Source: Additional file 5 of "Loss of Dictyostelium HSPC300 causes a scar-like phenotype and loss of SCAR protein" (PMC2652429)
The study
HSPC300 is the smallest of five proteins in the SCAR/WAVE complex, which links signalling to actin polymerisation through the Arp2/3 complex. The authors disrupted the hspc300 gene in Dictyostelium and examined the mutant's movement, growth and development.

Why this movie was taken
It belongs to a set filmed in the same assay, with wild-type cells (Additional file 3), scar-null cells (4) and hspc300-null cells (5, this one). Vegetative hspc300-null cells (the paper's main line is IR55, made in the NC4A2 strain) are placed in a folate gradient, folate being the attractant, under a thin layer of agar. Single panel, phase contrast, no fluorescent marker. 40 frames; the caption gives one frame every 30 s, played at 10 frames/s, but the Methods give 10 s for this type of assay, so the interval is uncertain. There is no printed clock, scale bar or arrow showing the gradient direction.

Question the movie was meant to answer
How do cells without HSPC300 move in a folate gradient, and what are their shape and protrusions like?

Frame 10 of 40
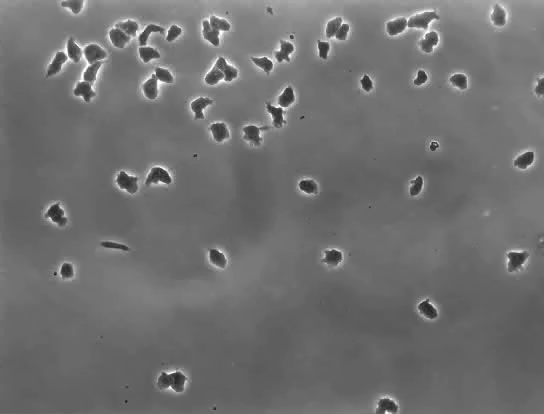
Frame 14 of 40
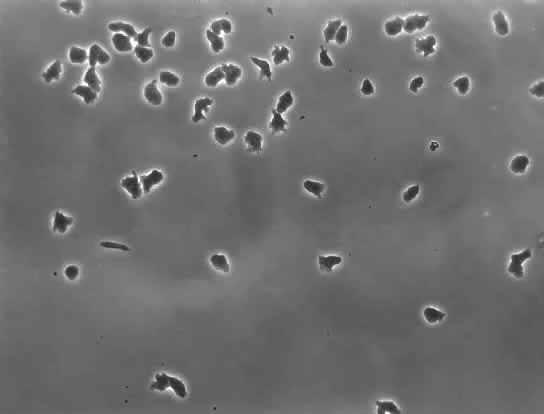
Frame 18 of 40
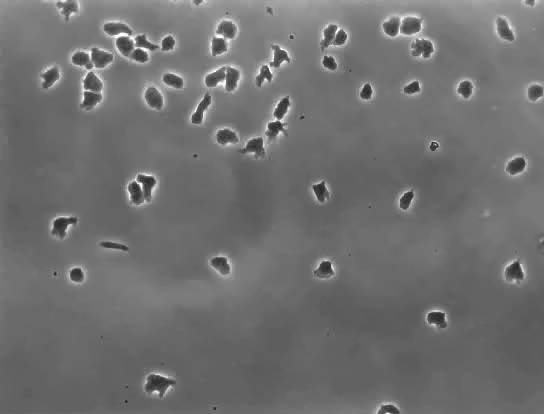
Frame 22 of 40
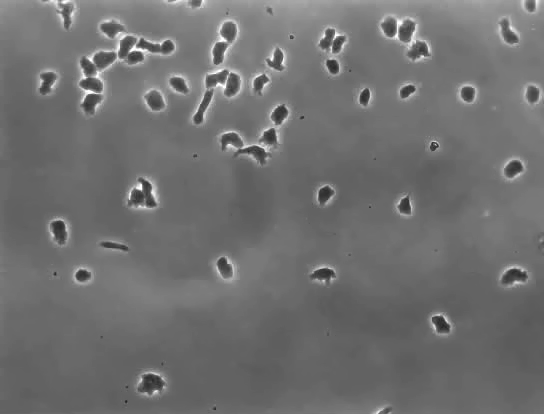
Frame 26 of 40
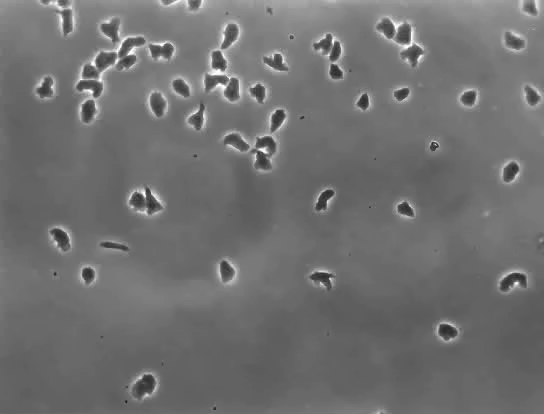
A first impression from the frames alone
Fronts repeatedly split into two flank lobes with a lagging middle, so arches open toward the direction of travel. Seen: cells repeatedly become arches whose smooth convex side faces the crowd and whose hollow side faces the way they travel. Examples are the right partner near frames 10-11, a crowd-edge cell at 21-23, crowd cells at 25-30, the far cells at 22-30 and the large cell at 38-40. The notes record the arches singly, not their shared orientation. This is the reverse of a convex lamellar front. Inference: residual protrusion machinery may start at two flanks without filling the middle, either because SCAR-driven branched actin normally merges neighbouring protrusions or because the centre is held back by adhesion or myosin. Ordinary pseudopod splitting is the main alternative.

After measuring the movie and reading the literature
Forward-opening arches are ordinary, commoner in wild-type cells
Some mutant amoebae briefly become arches that open toward the attractant, but normal cells in the same assay do so more often, so it looks like ordinary splitting of the cell front and not a fault caused by losing the gene.

What cannot be tested comes first. There is no actin or myosin marker, so the cause of the hollow is open, and there is one movie per genotype, so differences between strains may be differences between dishes.

Cells lacking HSPC300 do sometimes take the shape the first reader described: a smooth back and a hollow side facing the way the population moves. One named cell is nearer to a hook and some crowd-edge cases touch neighbours. Among isolated mutant cells the deepest hollow faces forward in 5.5% of 1067 cell-frames, in 15 of 59 track segments, with a modest forward bias (mean cosine 0.40, interval 0.10 to 0.67). Several cells open sideways or backward, and against each cell's own velocity the bias is weak. The "lagging middle" is right as a description: in 14 of 14 mutant onsets the hollow was mostly not former cell body, so lobes advanced around it.

The decisive comparison is the wild-type movie, which the first reader named as the refuting case. Wild-type cells make larger forward-opening arches, plain in raw frames: 20.8% of 944 cell-frames and 40 of 76 segments, with a longest run of 23 frames against 8 and a similar bias (0.37). Their hollows also form by lobes advancing (30 of 36). Three measurements do not favour my reading: median run is the same (2 frames), the forward share is nominally higher in the mutant when crowded cells are included (52% against 38%, difference interval -0.01 to 0.29), and refilling could not be separated (1 of 7 against 5 of 29 hollows mostly filled four frames later).

The proposed mechanism, that missing SCAR activity leaves the middle unfilled, predicts more arches in the mutant, and fewer were found. The better explanation is ordinary pseudopod splitting. Splitting gives close to 90% of new pseudopods, and a split pseudopod under agar has been pictured and modelled. Cells without SCAR keep pseudopods through WASP, so fewer, smaller splits are unsurprising.

The source paper does not describe arches, but Figure 2A shows wild-type arches beside compact mutants, and its text reports smaller protrusions in the mutants. This movie adds only a count. Whether adhesion or myosin passively holds the middle back, in any strain, remains untested.

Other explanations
1. SCAR loss stops the middle filling: about 5%. It predicts more or longer front-open arches in the mutant; fewer were measured (15 of 59 against 40 of 76 segments). Refilling was tested: 4 frames after the last arch frame the hollow was at least 70% filled in 1 of 7 mutant and 5 of 29 wild-type events, median fill 0.22 and 0.30; too few mutant events to separate them, so a small filling defect is not excluded.
2. Middle held by adhesion or myosin, in any genotype: untested without markers. Active pull-back of the middle is disfavoured (0 of 14 mutant onsets, 2 of 36 wild-type); passive holding is not. About 10% as a main cause.
3. Bending or indenting by neighbours: explains some crowd-edge cases, not isolated ones, where the gradient-axis bias remains.
4. Segmentation or halo artefact: minor; brighter wild-type interiors may add false concavities, but arches are visible in raw frames.
5. Random direction: disfavoured on the gradient axis (interval above 0), not clearly excluded for each mutant cell's own direction.

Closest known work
Nearest opened: PMC3096608 (passages): close to 90% of new pseudopods arise by splitting and daughters are retracted selectively. Same process; not SCAR-complex mutants.
PMC12088397 (passages): Fig 1A legend describes a Dictyostelium cell splitting its pseudopod during chemotaxis under agar; models two pseudopods competing until one remains. Same geometry; mutants of the complex not examined in the passages read.
PMC2729408 (passages): selective retraction of multiple pseudopodia aids chemotaxis, but alternate left/right splitting is commoner than symmetric splitting; cAMP, not folate.
PMC5800805 (passages): without SCAR, WASP moves to the leading edge and gives morphologically normal pseudopods; folate under agarose. Fits mutants retaining some splitting.
PMC5532237 (abstract only): blebs prefer concave regions; not tested here.
What is left as new: only the count of front-open arches by genotype, from one movie each.

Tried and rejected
Mutant excess of concave fronts: rejected, wild type has more. Stronger forward alignment in the mutant: not shown; nominally higher with crowded cells, all difference intervals include zero. Middle retraction as the origin: 0 of 14 mutant onsets. Slower refilling: undecided, 7 mutant events. Neighbour contact as sole cause: isolated cells keep the gradient-axis bias. Threshold and size: ranking of concavity frequency against wild type unchanged. scar-null direction varied with threshold and with isolation (cosine 0.0 with crowded cells, 0.39 isolated; 4 of 20 segments front-open), so it is not relied on. cAMP movies not scored.

